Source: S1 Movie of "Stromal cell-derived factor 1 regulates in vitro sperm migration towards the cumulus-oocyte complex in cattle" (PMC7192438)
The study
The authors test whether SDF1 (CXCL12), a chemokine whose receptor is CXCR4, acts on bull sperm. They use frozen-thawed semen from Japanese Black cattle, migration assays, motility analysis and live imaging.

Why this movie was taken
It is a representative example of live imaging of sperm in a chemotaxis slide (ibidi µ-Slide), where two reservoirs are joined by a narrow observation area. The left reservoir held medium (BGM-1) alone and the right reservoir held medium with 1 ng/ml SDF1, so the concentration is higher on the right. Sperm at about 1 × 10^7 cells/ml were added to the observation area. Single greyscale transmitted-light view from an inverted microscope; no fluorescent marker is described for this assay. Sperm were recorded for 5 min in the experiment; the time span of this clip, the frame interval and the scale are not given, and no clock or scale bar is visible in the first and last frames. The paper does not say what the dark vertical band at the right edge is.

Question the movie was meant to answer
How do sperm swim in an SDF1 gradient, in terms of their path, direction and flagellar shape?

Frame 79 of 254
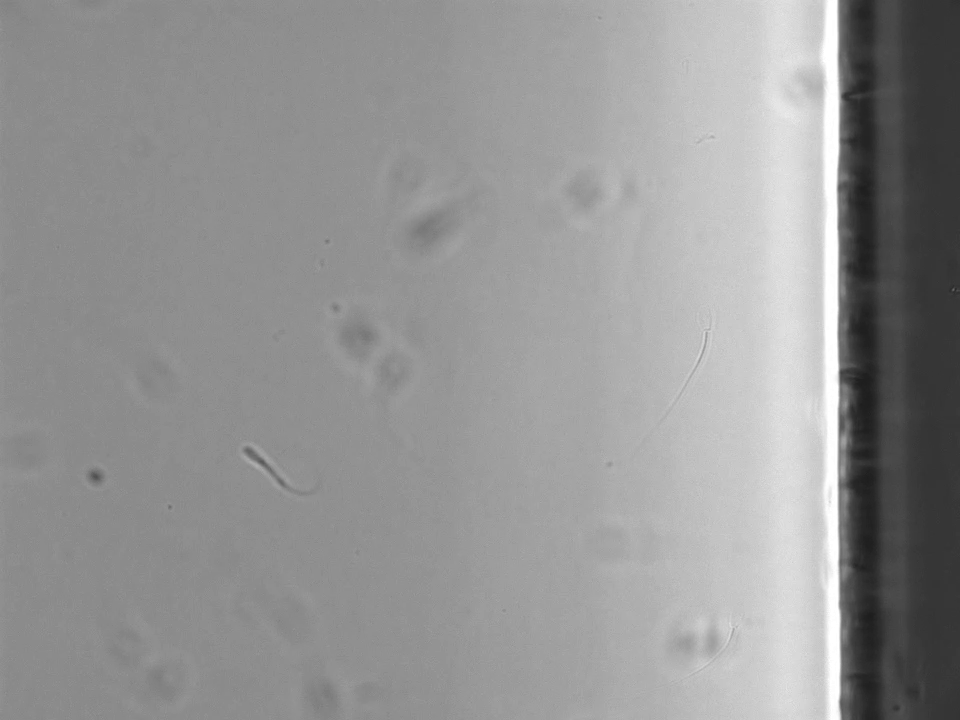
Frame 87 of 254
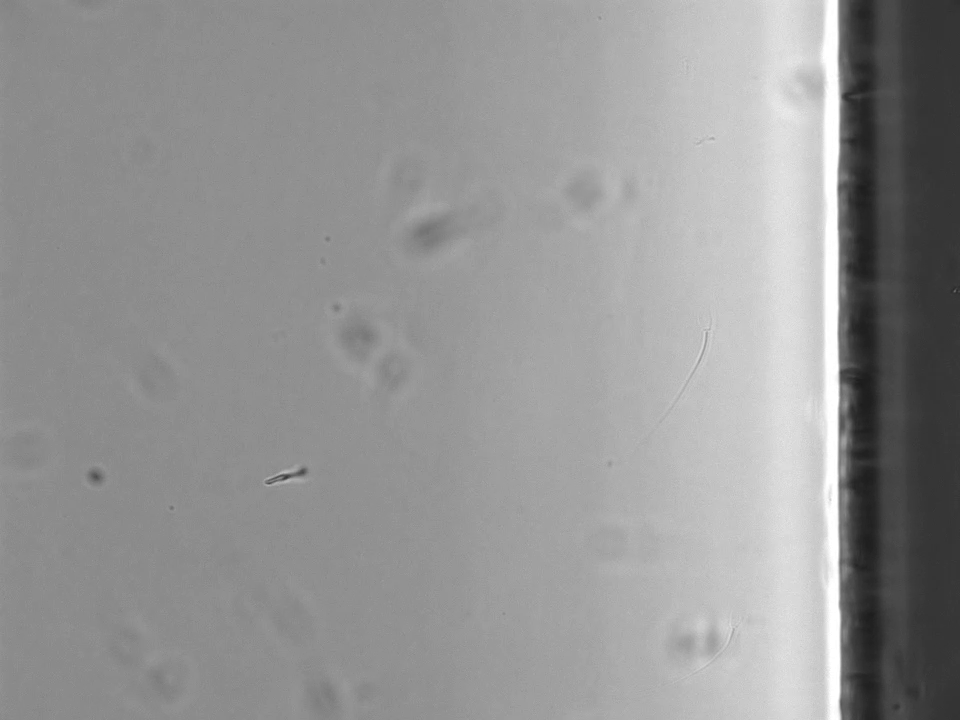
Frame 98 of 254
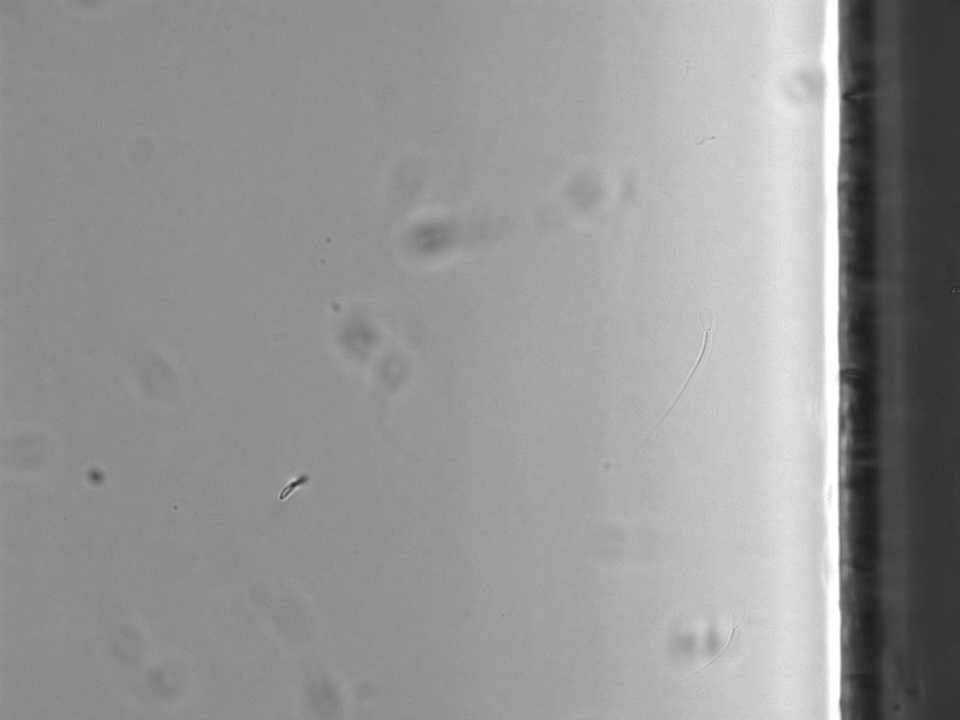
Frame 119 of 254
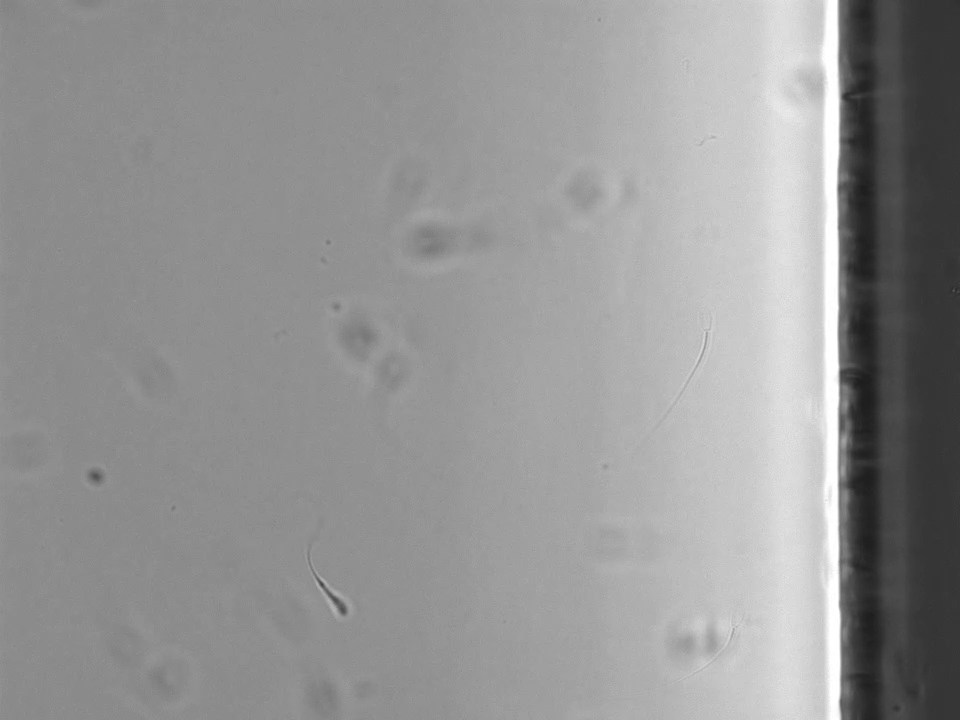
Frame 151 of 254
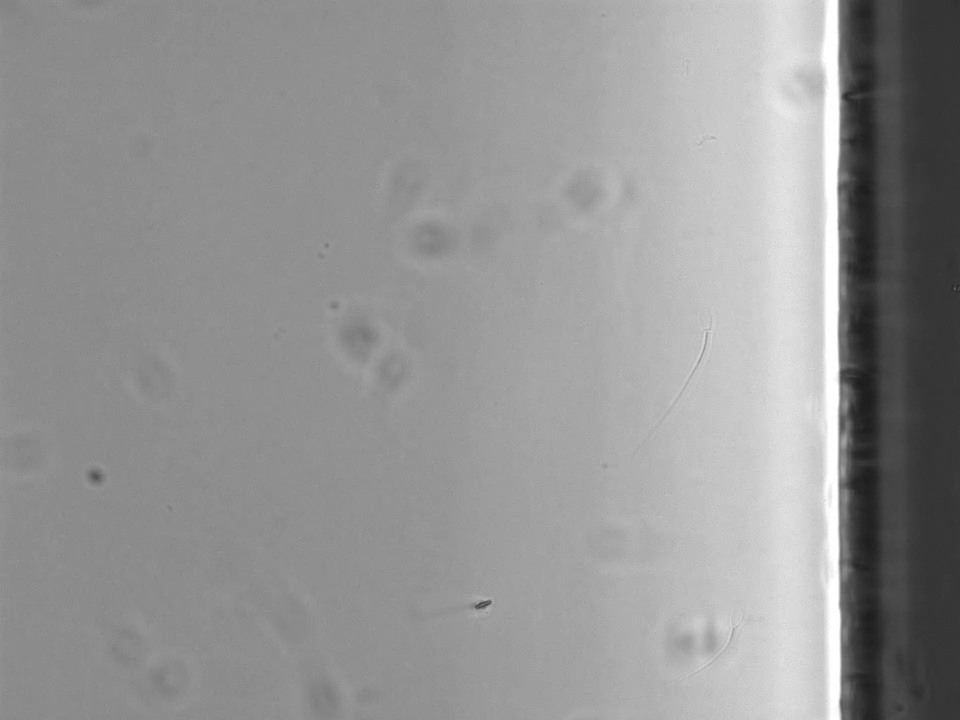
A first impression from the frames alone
One sperm changes from full-circle gyration to persistent travel. Seen: up to about frame 98 the head goes repeatedly through all directions while the cell stays in a small area, with a slow drift away from SDF1. By frames 109-138 the full circling has stopped and the cell travels many head-lengths, first across the gradient and then toward SDF1. Known: bovine sperm that roll turn an asymmetric beat into progress, and loosely tethered sperm can detach. Inference: the change could be a chemokine-triggered change of beat or rolling, release of an unseen tether, or a spontaneous change of motility mode. The first progressive leg runs mostly across the gradient, so the switch and the choice of direction may be separate events. This is one cell, so the cause is open.

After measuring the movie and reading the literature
A whirling bull sperm starts to travel
One bull sperm (the only trackable swimming cell in the only movie) whirls almost on the spot with its head sweeping full circles, then within about ten frames points mostly one way and moves off about six times faster; its spin axis may have tipped into view, but that is untested, as is any role of the chemokine.

What cannot be tested comes first. This is one switch in one cell in the only movie. There is no control clip, no depth record, and sampling is below the beat rate, so no cause can be shown.

The event itself is real. With 27 repeated frames removed, the cell moves about 1-3 pixels per frame until frame 108 and is nearly still at 98; from 108 to 133 it moves at about 7. Before, its head points everywhere (R=0.23); from frame 99 directions cluster (R=0.61, then 0.69), slightly before speed rises (block-permutation p=0.0003). 'Persistent' travel is too strong: the cell slows to 1.26 near frame 149, and it had reached 4.57 near frame 58 while still whirling. The leg across the gradient is brief (98-109); by 109-133 the cell already moves obliquely toward SDF1.

The whirling is orderly. Over frames 1-100 head direction turns about a quarter circle per camera frame in one apparent sense, in hand-scored directions and an automatic centroid alike; the automatic head-point tracks show it only weakly.

I favour, at about 45%, a rotating swimmer whose axis tips from steep toward the image plane. Its projected extent rises from 78 to 102 pixels whichever earlier window is compared, and edge sharpness changes. But evidence is mixed. Visible length in frames 1-30 was already as long as after the switch (97 against 101, p=0.75). In frames 104-150 the automatic centroids show no dominant rotation of the earlier kind, and later a new frequency dominates in four of five descriptors. A spontaneous change of beat or rolling therefore remains close behind (32%). A fixed tether throughout is unlikely because the whirling cell drifted about 100 pixels with no visible attachment; a short-lived one is possible. An SDF1 trigger is neither supported nor excluded.

The paper shows this cell in Fig 4B and calls the moment a turn by asymmetric flagellar bends. In what I read, it does not report the whirling, speed jump or change of projected size. Its medium contained caffeine. The nearest known result, PMC13187331, found 18 of 48 caffeine-treated bull sperm switching between circling and wandering without a chemokine gradient. Mouse sperm do similar things by rolling or detaching, and human sperm link hyperactivated turns with chemotactic runs.

So this is an ordinary kind of event in a new setting. A two-dimensional turn score might count tipping as turning, but one cell only raises that question; fast three-dimensional imaging of many cells with and without SDF1 would answer it.

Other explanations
1. Spontaneous change of beat or rolling (32%). For: the frequency content changes after the switch; caffeine-treated bull sperm switch between circling and wandering when rolling stops and resumes (PMC13187331). Against: head views already alternate face-on and edge-on before the switch; those published switches were in viscoelastic medium.
2. Release from a tether (10%). For: transient attachment and release occur in mouse sperm (PMC4354980); frames 60-108 hold nearly one place. Against: the gyrating cell's mean position moved from x=383 to 278 px and no attachment is seen. A tether limited to frames 60-105 is not excluded.
3. SDF1-triggered switch (10%). For: it then goes toward SDF1; the paper reports more turns among right-going sperm (Fig 4C). Against: turns are also plotted without a gradient (about 6-9%); the clip was published as an example of a turn to the right; no control movie. Untested.
4. Frame or display artefact (3%). Against: persists with repeats removed.

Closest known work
Nearest: PMC13187331 (opened in part). Caffeine-hyperactivated bull sperm switch stochastically between circling and wandering as rolling stops and resumes: 18 of 48 cells. Same species, drug and kind of switch; differs in viscoelastic medium, slower circling (1.8 /s) and periods of tens of seconds. Left as new: only a single example in an SDF1 slide, with fast coherent head gyration and a possible axis tilt.
PMC4354980 (opened in part): mouse sperm change path abruptly by sparse rolling or detachment; differs in species and shown attachment.
PMC8387022 (opened in part): bovine rolling sperm progress, non-rolling sperm circle, governed by viscosity.
PMC3233563 (opened in part): human sperm in a gradient suppress hyperactivation and run, otherwise turn; other species and attractant, with controls.
PMC11809349 (opened in part): simulated sperm head precession about a progressive axis; no observed switch.
PMC4667638 (opened in part): bull sperm switch between rolling bulk and flat surface swimming.
Beyond the source, my one SDF1 search gave no paper on sperm trajectories.

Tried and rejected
Automatic head arrows mis-signed many frames, so directions were hand-scored and cross-checked with automatic centroids. First tracking script returned nothing. Frame-independent p values for length were replaced by block permutation, which removed the length difference against frames 1-30. The idea that one unchanged rotation continues through the switch was not upheld: unclear in 104-150, with a new +0.195 peak later. One fixed tether throughout is rejected because the centre moves. Random tumbling is rejected because rotation is coherent. No conversion to micrometres or hertz: no scale or clock, and aliasing.

